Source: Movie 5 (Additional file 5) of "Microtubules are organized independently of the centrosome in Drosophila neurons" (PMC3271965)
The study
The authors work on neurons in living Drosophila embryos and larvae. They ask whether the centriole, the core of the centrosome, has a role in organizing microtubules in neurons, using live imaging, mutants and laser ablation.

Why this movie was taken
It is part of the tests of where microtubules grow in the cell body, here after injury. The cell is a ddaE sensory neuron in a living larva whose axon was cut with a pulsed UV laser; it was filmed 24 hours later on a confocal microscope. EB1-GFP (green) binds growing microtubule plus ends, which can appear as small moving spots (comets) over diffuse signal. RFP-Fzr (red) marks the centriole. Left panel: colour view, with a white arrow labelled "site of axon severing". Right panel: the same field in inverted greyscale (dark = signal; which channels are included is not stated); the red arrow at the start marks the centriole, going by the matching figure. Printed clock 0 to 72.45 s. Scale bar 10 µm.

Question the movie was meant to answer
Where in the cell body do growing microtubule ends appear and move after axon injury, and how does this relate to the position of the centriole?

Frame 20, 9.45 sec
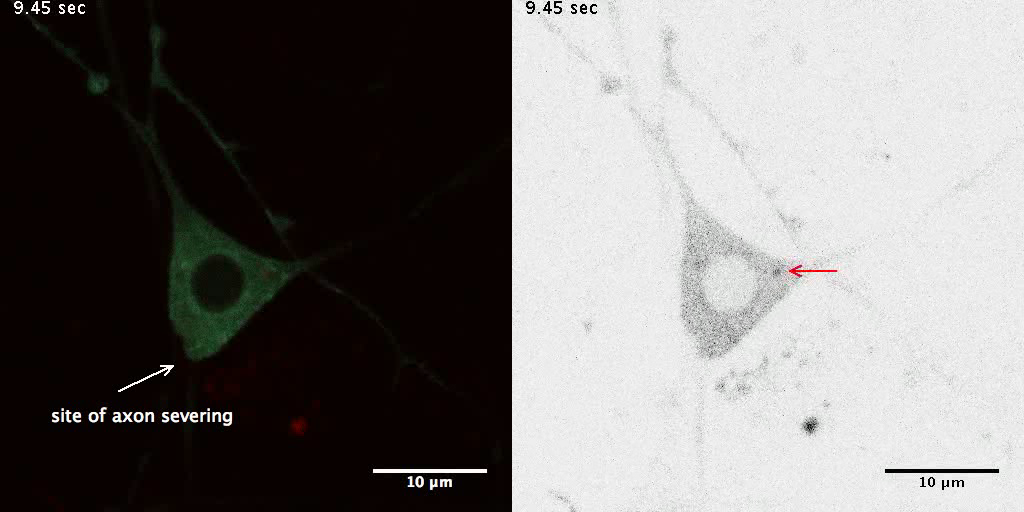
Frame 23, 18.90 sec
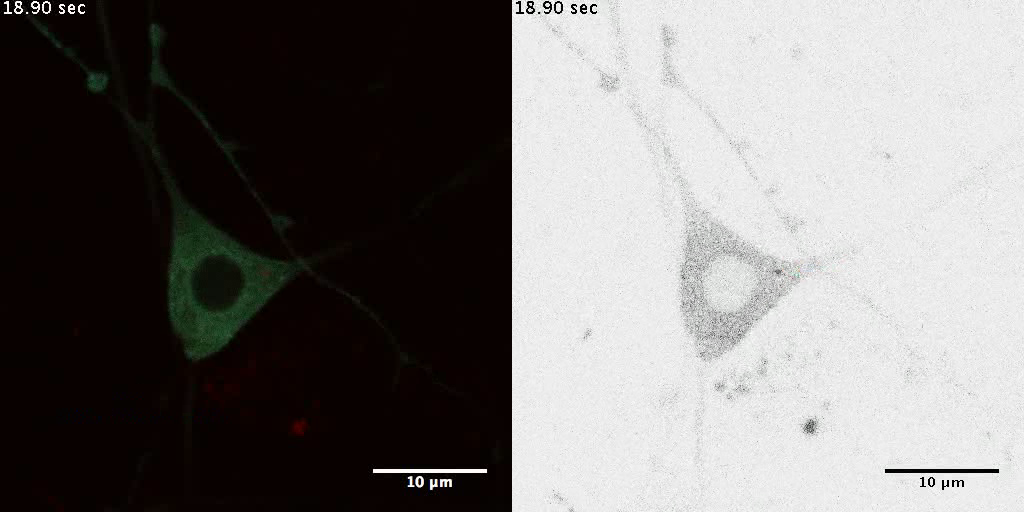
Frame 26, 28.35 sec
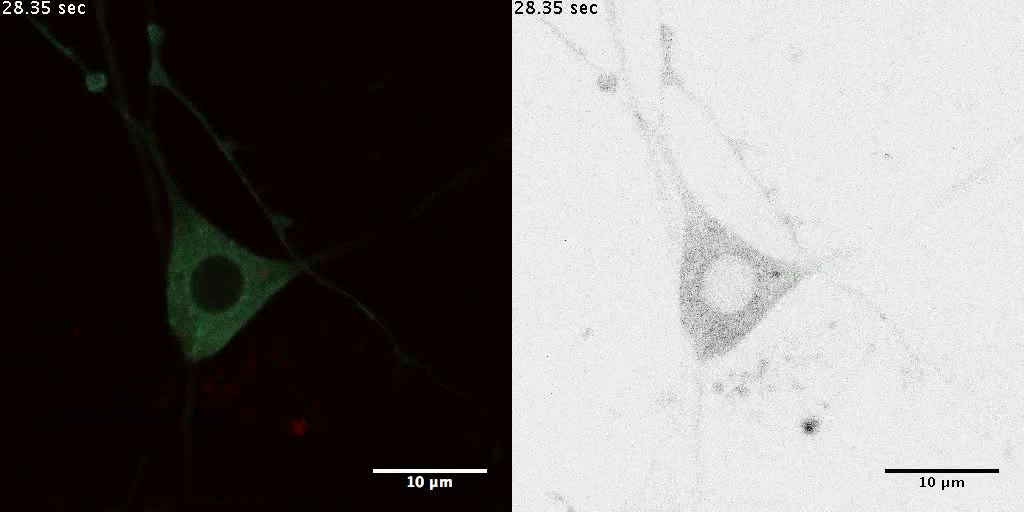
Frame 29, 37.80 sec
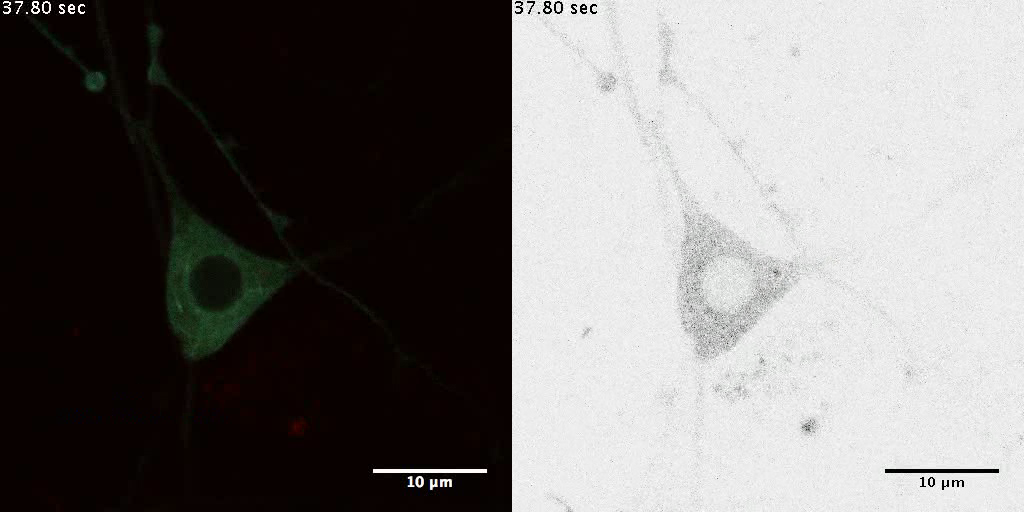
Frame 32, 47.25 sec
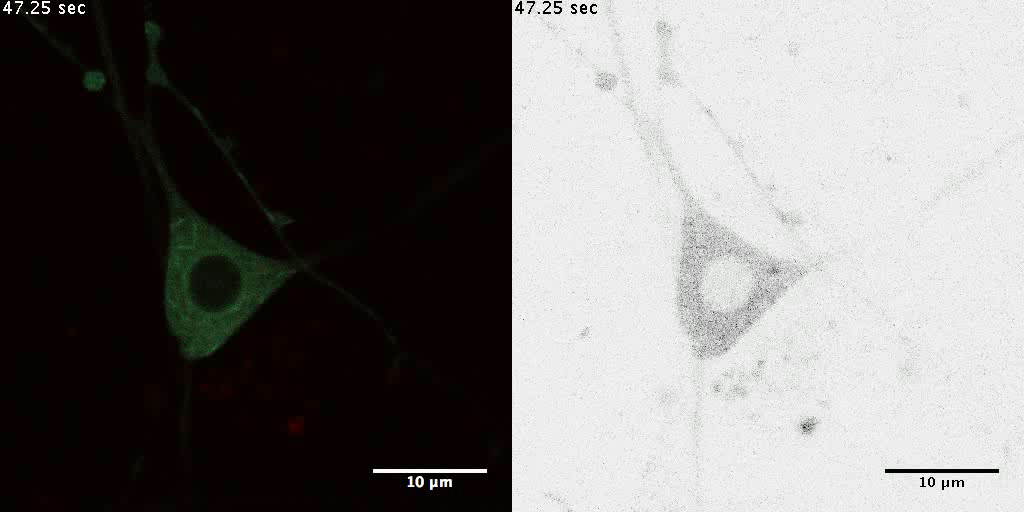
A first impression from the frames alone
EB1-GFP spots run in both directions along one fibre near the injured cell. Seen: spots move steadily away from the soma on the far stretch and, at other times, back toward it. On the stretch near the long dendrite most run toward the branch point. Known: mature fly dendrites are mostly minus-end-out, axons plus-end-out, and axotomy can alter microtubule dynamics and dendrite polarity. Inference: if the fibre belongs to the cut cell and the spots are plus ends, this could be a dendrite with mixed polarity, perhaps partway to becoming axon-like. A neighbour's fibre, two overlapping fibres or transported cargo could give the same picture. Each direction is supported by runs over several frames; the cause is unknown.

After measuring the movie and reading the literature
Growing microtubule tips travel both ways in fibre
Beside one fly sensory neuron whose axon was cut a day earlier, bright spots that look like growing microtubule tips run in both directions along one thin fibre whose parent cell is unknown, and such two-way traffic is already known from injured and uninjured fly dendrites.

The question was whether EB1-GFP spots really run both ways along the thin fibre crossing the side dendrite of a cut ddaE neuron, and whether this shows a dendrite turning into an axon. What cannot be tested here comes first: the fibre's parent cell, its traffic before the cut, and plus ends against cargo.

The two-way movement is real, in one fibre of one movie. The kymograph shows three long runs toward the upper-left knob (7-14 um, 0.28-0.33 um/s), one long run outward on the far stretch (8.6 um, 0.17 um/s), and four to six short runs that way on the upper stretch. Both directions exceed all 30 time-shuffles, and paths beside the fibre lack the pattern. On the far stretch the outward run comes first and the inward run follows, as the first reader said; one particle reversing at the branch point is not excluded there. No clear majority direction exists on the upper stretch.

The fibre probably does not arise from the cut cell at the crossing. One spot passes straight through. While focus shifted, the fibre brightened but the side dendrite did not, and a dark gap separated them at frame 19. The soma brightened too, so this test is imperfect, and a link through a faint process at upper left remains possible. Without the parent cell, 'toward the soma' has no firm meaning.

Two measurements count against a single mixed fibre of plus ends. The opposed runs on the far stretch lie 0.14 um apart sideways, which could mean two tracks. Speeds are up to 2-3 times those in Movie 6, which could mean cargo, or a different setup or clock; the display mixes channels too much to decide.

Mixed traffic is not special to injury. In the uninjured control of Movie 6, one reversed comet crosses a normal one on the ddaE shaft, while a side branch is one-way. The paper's Figure 5 gives about 11% reversed comets. The matched uninjured movie was unusable.

The source paper uses this movie for the cell body; Figure 3D draws a few tracks on this fibre without comment. Opposed dots in single uninjured dendrites were reported in 2007, mixed young dendrites in 2012, and mixed or plus-end-out neurites 24 h after axotomy in 2017.

Conclusion: the observation stands, mixed polarity is the likely reading, and conversion of an injured dendrite is not shown. A z-stack and a pre-injury movie would settle it.

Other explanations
1. The fibre belongs to the cut ddaE by way of the upper dendrite, with polarity mixed because of axotomy (about 20%). For: possible link at (147,125); mixed and plus-end-out neurites 24 h after axotomy in ddaC. Against: apparent different depth at the crossing; no pre-injury view; a reversed comet also occurs without injury (paper Fig. 5B).
2. Two fasciculated fibres of opposite polarity (about 20%). For: cannot be split by light microscopy; L3 and R1 are 1.6 px apart laterally, and R4 lies 1.8 px off. Against: L1, L2, R3, R5, R6 and R7 all lie within 0.7 px of the midline, with no consistent split by direction on the upper stretch; the fibre looks single.
3. Transported cargo (about 15%). For: 0.17-0.35 um/s against 0.11-0.15 um/s in Movie 6 branch A; the two directions differ in speed on the far stretch (0.17 against 0.33 um/s); the spots also show in the display's red and inverted channels. Against: long runs without pauses, EB1-GFP as the label; the speed gap could be setup or clock.
4. Noise, drift or compression (below 2%): rejected.
Rivals overlap and are not exclusive.

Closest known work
Nearest: PMC5561650 (passages opened): after ddaC axotomy, neurites are scored as minus-end-out, mixed or plus-end-out with EB1-GFP at 8 and 24 h; all proximally cut cells have at least one plus-end-out neurite at 24 h. Same lab, label and time after injury; differs in identified cell and neurite.
PMC1868948 (passages opened): uninjured early L2 da neurons, 53 of 55 dendritic dots toward the soma; 'Occasionally, dendrites were observed that had dots moving in opposite directions'. Same event without injury.
PMC3570434 (passages opened): mixed polarity early in development, about 70% minus-end-out in early larvae, near uniform by 2 days after hatching.
PMC8496546 (passages opened): class IV terminals 20-40% anterograde, primary dendrites below 2%.
PMC2836963, an id recalled from memory, could not be opened and is not evidence.
Left as new: only this one unidentified fibre, with near-even traffic.

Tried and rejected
Noise or compression as source (rejected: shuffles; off-fibre paths). Drift (small, corrected). A bouncing particle: several runs seem to start where opposite runs pass; fainter earlier segments suggest true crossings, but R1 ending and L3 starting at the far branch point around frame 33 remains ambiguous, so one reversing particle is not excluded there. Colour as a test of cargo (unusable: left red channel correlates 0.80-0.94 with green, inverted panel 0.43-0.64). Movie 3 as matched control (unusable). The Movie 6 shaft and thin-fibre panels of a check doubled back and were not used. The motion-energy share is near 0.5 also for fibres without comets (Movie 6 thick diagonal 0.49), so it carries little weight.

